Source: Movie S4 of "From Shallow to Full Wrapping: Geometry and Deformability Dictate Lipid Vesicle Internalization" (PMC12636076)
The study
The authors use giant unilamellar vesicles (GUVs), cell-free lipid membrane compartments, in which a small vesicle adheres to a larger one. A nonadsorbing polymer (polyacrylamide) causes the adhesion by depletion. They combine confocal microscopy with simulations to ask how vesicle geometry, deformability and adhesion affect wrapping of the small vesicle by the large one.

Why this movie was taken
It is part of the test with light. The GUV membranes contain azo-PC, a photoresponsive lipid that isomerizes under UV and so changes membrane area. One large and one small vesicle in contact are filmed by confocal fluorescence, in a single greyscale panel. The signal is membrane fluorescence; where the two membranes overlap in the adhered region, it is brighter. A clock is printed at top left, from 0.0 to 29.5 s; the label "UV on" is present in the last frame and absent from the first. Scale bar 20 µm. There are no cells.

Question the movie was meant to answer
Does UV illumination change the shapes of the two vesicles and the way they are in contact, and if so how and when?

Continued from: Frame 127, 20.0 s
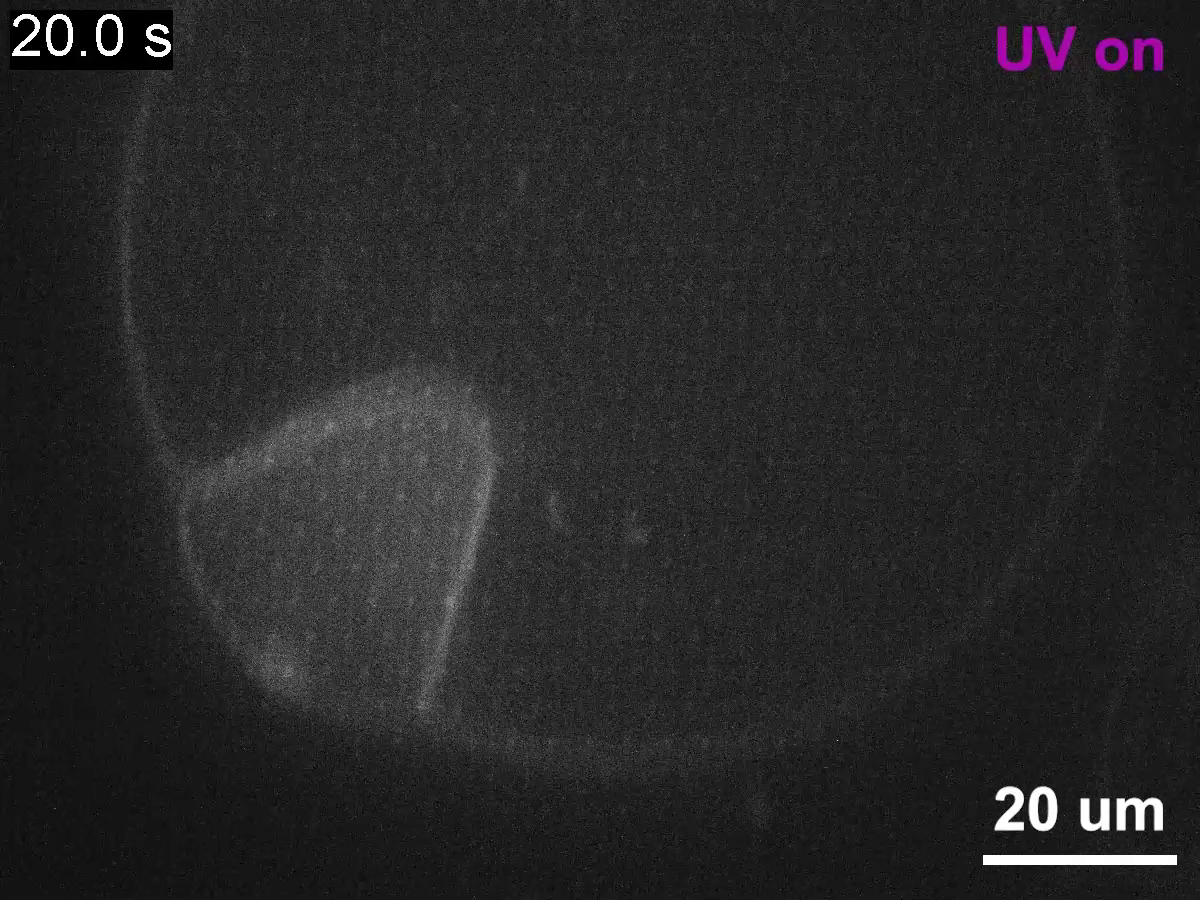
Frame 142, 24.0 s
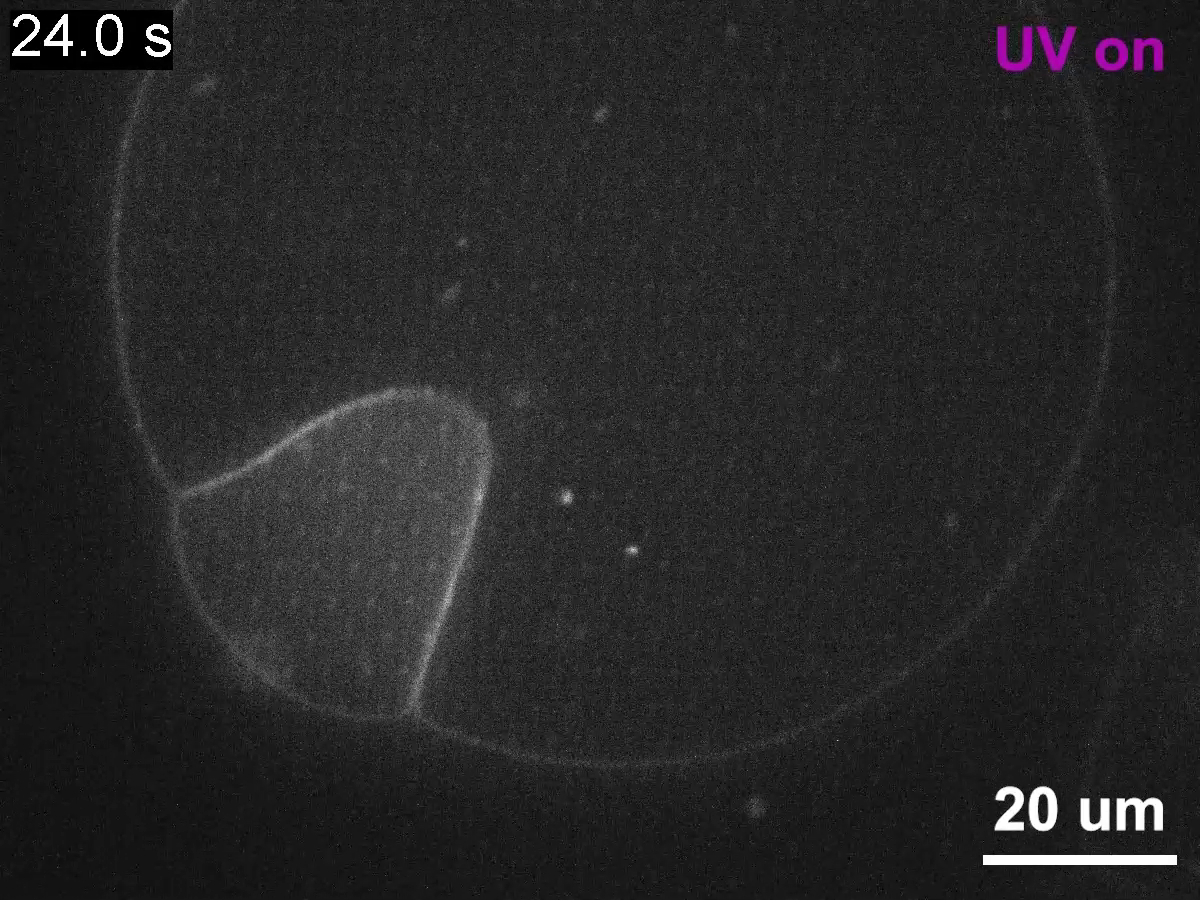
The adhered pair holds its new, deeper but still partial wrapping, and only the contact zone keeps making small shape changes. Through these 4 s the corners stay sharp and about 33-34 µm apart, the cap keeps a depth of about 26 µm from the line joining them, and the exposed side keeps its curvature. The large vesicle's section width is also unchanged, so a focus shift is unlikely to be hiding further wrapping. This plateau under continuing UV fits azo-PC at its cis-rich steady state, with no new area to spend.

The flank beside the lower corner is more strongly S-curved around 21-22 s and straighter by 23.0-24.0 s, so the inward curve noted earlier was partly a reversible change. The whole pair is displaced abruptly by about 3 µm up to 20.5 s and by a further 1-2 µm up to 21.5 s, so flow may have pushed the flank, although it was already inward before. The free arcs stay smooth; adhesion has probably drawn most spare area into the contact zone, leaving the doubled membrane freer to bend. The tip band is sharp again by 20.5 s, which supports motion blur at 20.0 s.

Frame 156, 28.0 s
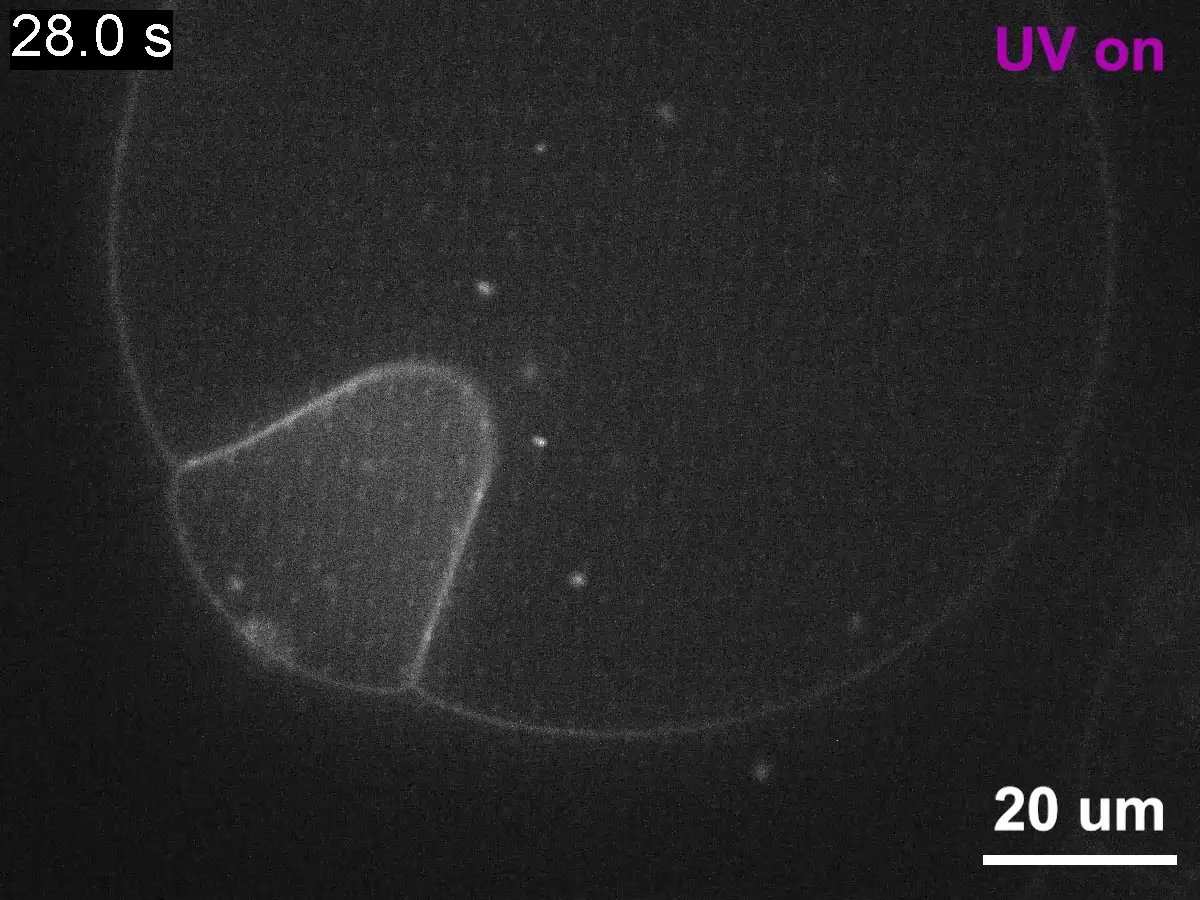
The adhered pair stays at its new balance, partly wrapped, and only the doubled membrane of the contact zone keeps flexing. Over these 4 s the corners stay sharp and about 33 µm apart, the cap keeps a depth of about 26-27 µm, and the exposed side keeps its curvature. Both vesicles drift together by about 3 µm, which adds no wrapping. Continued UV is therefore buying no further engulfment, as expected if cis azo-PC has stopped rising and the available area is spent.

The flank beside the lower corner bends inward again from 24.5 to 26.0 s, then straightens by 28.0 s, repeating the excursion seen around 21-22 s. This recurrence strengthens the reading of a slow, reversible fluctuation in a low-tension contact, although flow during the drift could help push it. The corners do not move with it, so the membranes bend together without visible peeling, and depletion attraction still holds them.

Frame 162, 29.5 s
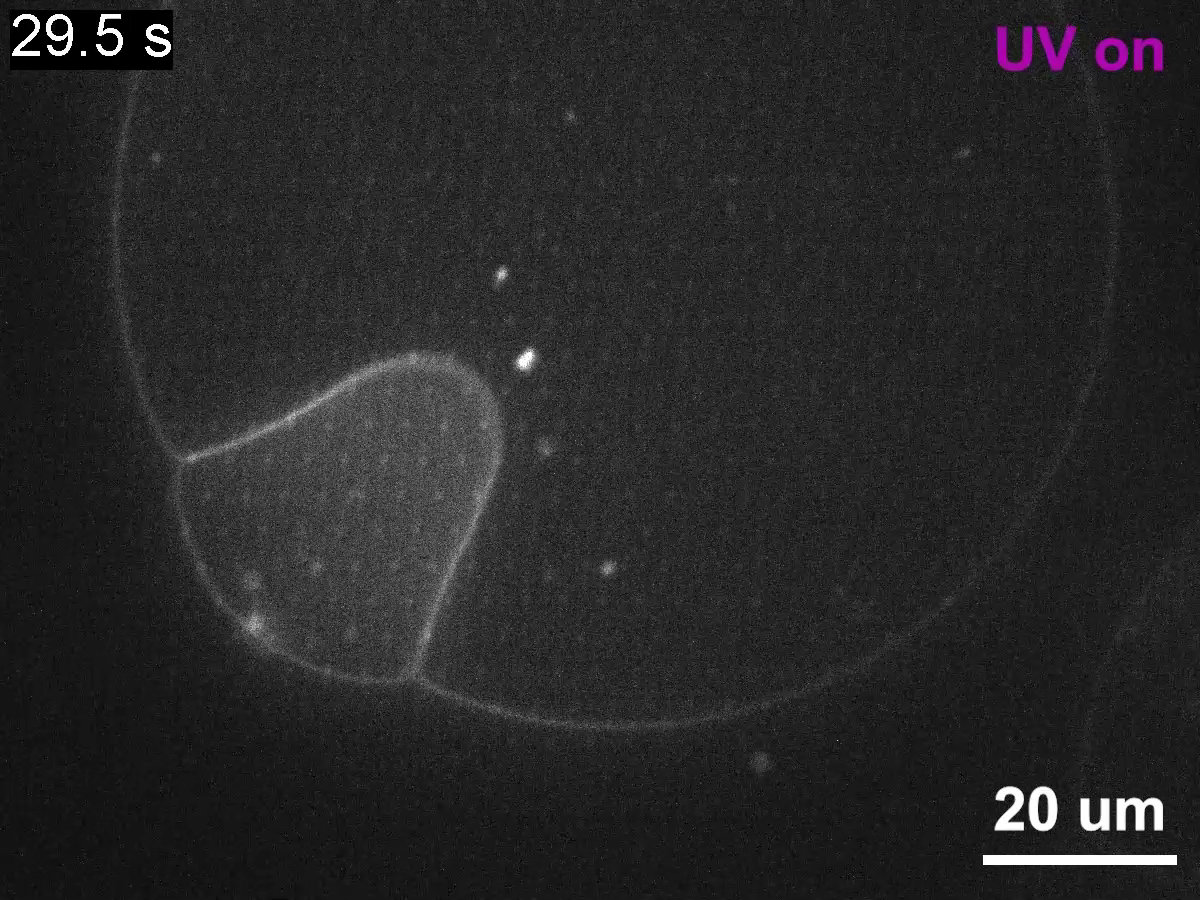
The adhered pair ends the movie at its new balance, deeper but still only partly wrapped, with the contact zone still flexing. The corners stay sharp and about 33 µm apart, the cap keeps a depth of about 26 µm, and the small vesicle's exposed side keeps its curvature. The flank beside the lower corner, straight at 28.0 s, bends inward again from 28.5 s and is still S-curved at 29.5 s. This third excursion, with the adhesion edge fixed, supports a low-tension double membrane that bends as one sheet, although drift-driven flow could contribute.

Across the movie, UV was followed within about a second by deepening of the contact, mostly complete within 8 s, and by partial closure of the opening from 37 to 33-34 µm. Azo-PC probably supplied area that depletion adhesion spent on wrapping until area and volume again became limiting. One optical section cannot measure total area, and without a UV-off period, reversibility remains untested here.

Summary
Two cell-free lipid compartments adhere because excluded polyacrylamide pushes their membranes together, against bending, tension and limits of area and volume. In the dark (0.0-4.0 s), the pair is steady: the small vesicle is a partly wrapped lens, with corners about 37 µm apart and a contact cap about 13-14 µm deep. UV is on by 4.5 s, and the cap straightens beside one corner in that frame. By 5.0 s it is about 16 µm deep and partly reverse-curved, and the small vesicle's exposed side has flattened by about 1.5 µm, which it recovers by 7.0 s. By then the opening has narrowed to about 34 µm. The cap is about 20 µm deep at 8.0 s, 24 µm at 12.0 s and 26 µm from about 15.5 s, where it stays while the contact keeps flexing. The corners end about 33 µm apart.

Azo-PC probably switched to cis early, adding area and lowering tension, so that adhesion could reshape the small vesicle into a deeper, pear-like form. Wrapping remains partial.

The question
Yes: both vesicles and their contact change with UV. The small vesicle goes from a lens to a pear shape, the large vesicle is indented about twice as deeply, and the exposed membrane shortens. The response begins by 4.5-5.0 s, is about 80% complete by 12.0 s and levels off near 15-16 s. The 0.0, 5.0, 12.0 and 16.0 s frames show this, and 24.0 and 29.5 s confirm the plateau.

The movie answers clearly what changed and when, but only partly why. The steady baseline and prompt onset link the change to UV, but there is one pair, one optical plane, no azo-PC-free control and no UV-off period. Area, tension and isomerization are inferred. All membranes dim together by nearly 40% as UV comes on, so the fainter contact band does not show unbinding.

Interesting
1. The small vesicle may mainly redistribute membrane, while the large one must find more. Treating the small vesicle as axially symmetric, I estimate volume unchanged within about 5%, about 20% more contact area, nearly 20% less exposed area and a total gain of about 4%, within error. The volume estimate dips about 13% at 7-8 s, when the tip is blurred, so the plane then probably misses the axis. Covering the deeper indentation needs about 1.5% more large-vesicle area, from azo-PC or from undulations too small to see. Confidence is low to moderate; fast three-dimensional imaging and micropipette measurements would test it.

2. Contact shape responds before the adhesion edge, and the whole response is slow. The cap deepens and the exposed side flattens by 5.0 s with corners still 37 µm apart; they close in by 7.0 s, and depth follows a time constant of about 5 s. Free azo-PC vesicles respond in about 0.5 s (PMC10625111), and light-driven engulfment of condensates takes 2-9 s (PMC11187966). The pace is therefore probably set by fluid and membrane motion, such as draining the gap or lipid drag, more than by photoswitching. Confidence is moderate; vary vesicle size, viscosity, polymer concentration and UV dose at higher frame rates.

3. One flank bends inward repeatedly (about 18.5-22, 24.5-27 and from 28.5 s) while the edge stays fixed. This could be slow fluctuation of a low-tension double membrane, or flow from drift and from the abrupt displacement at 20-21.5 s. Confidence is moderate for the motion, low for its cause; compare fluctuation spectra before and after UV without drift.

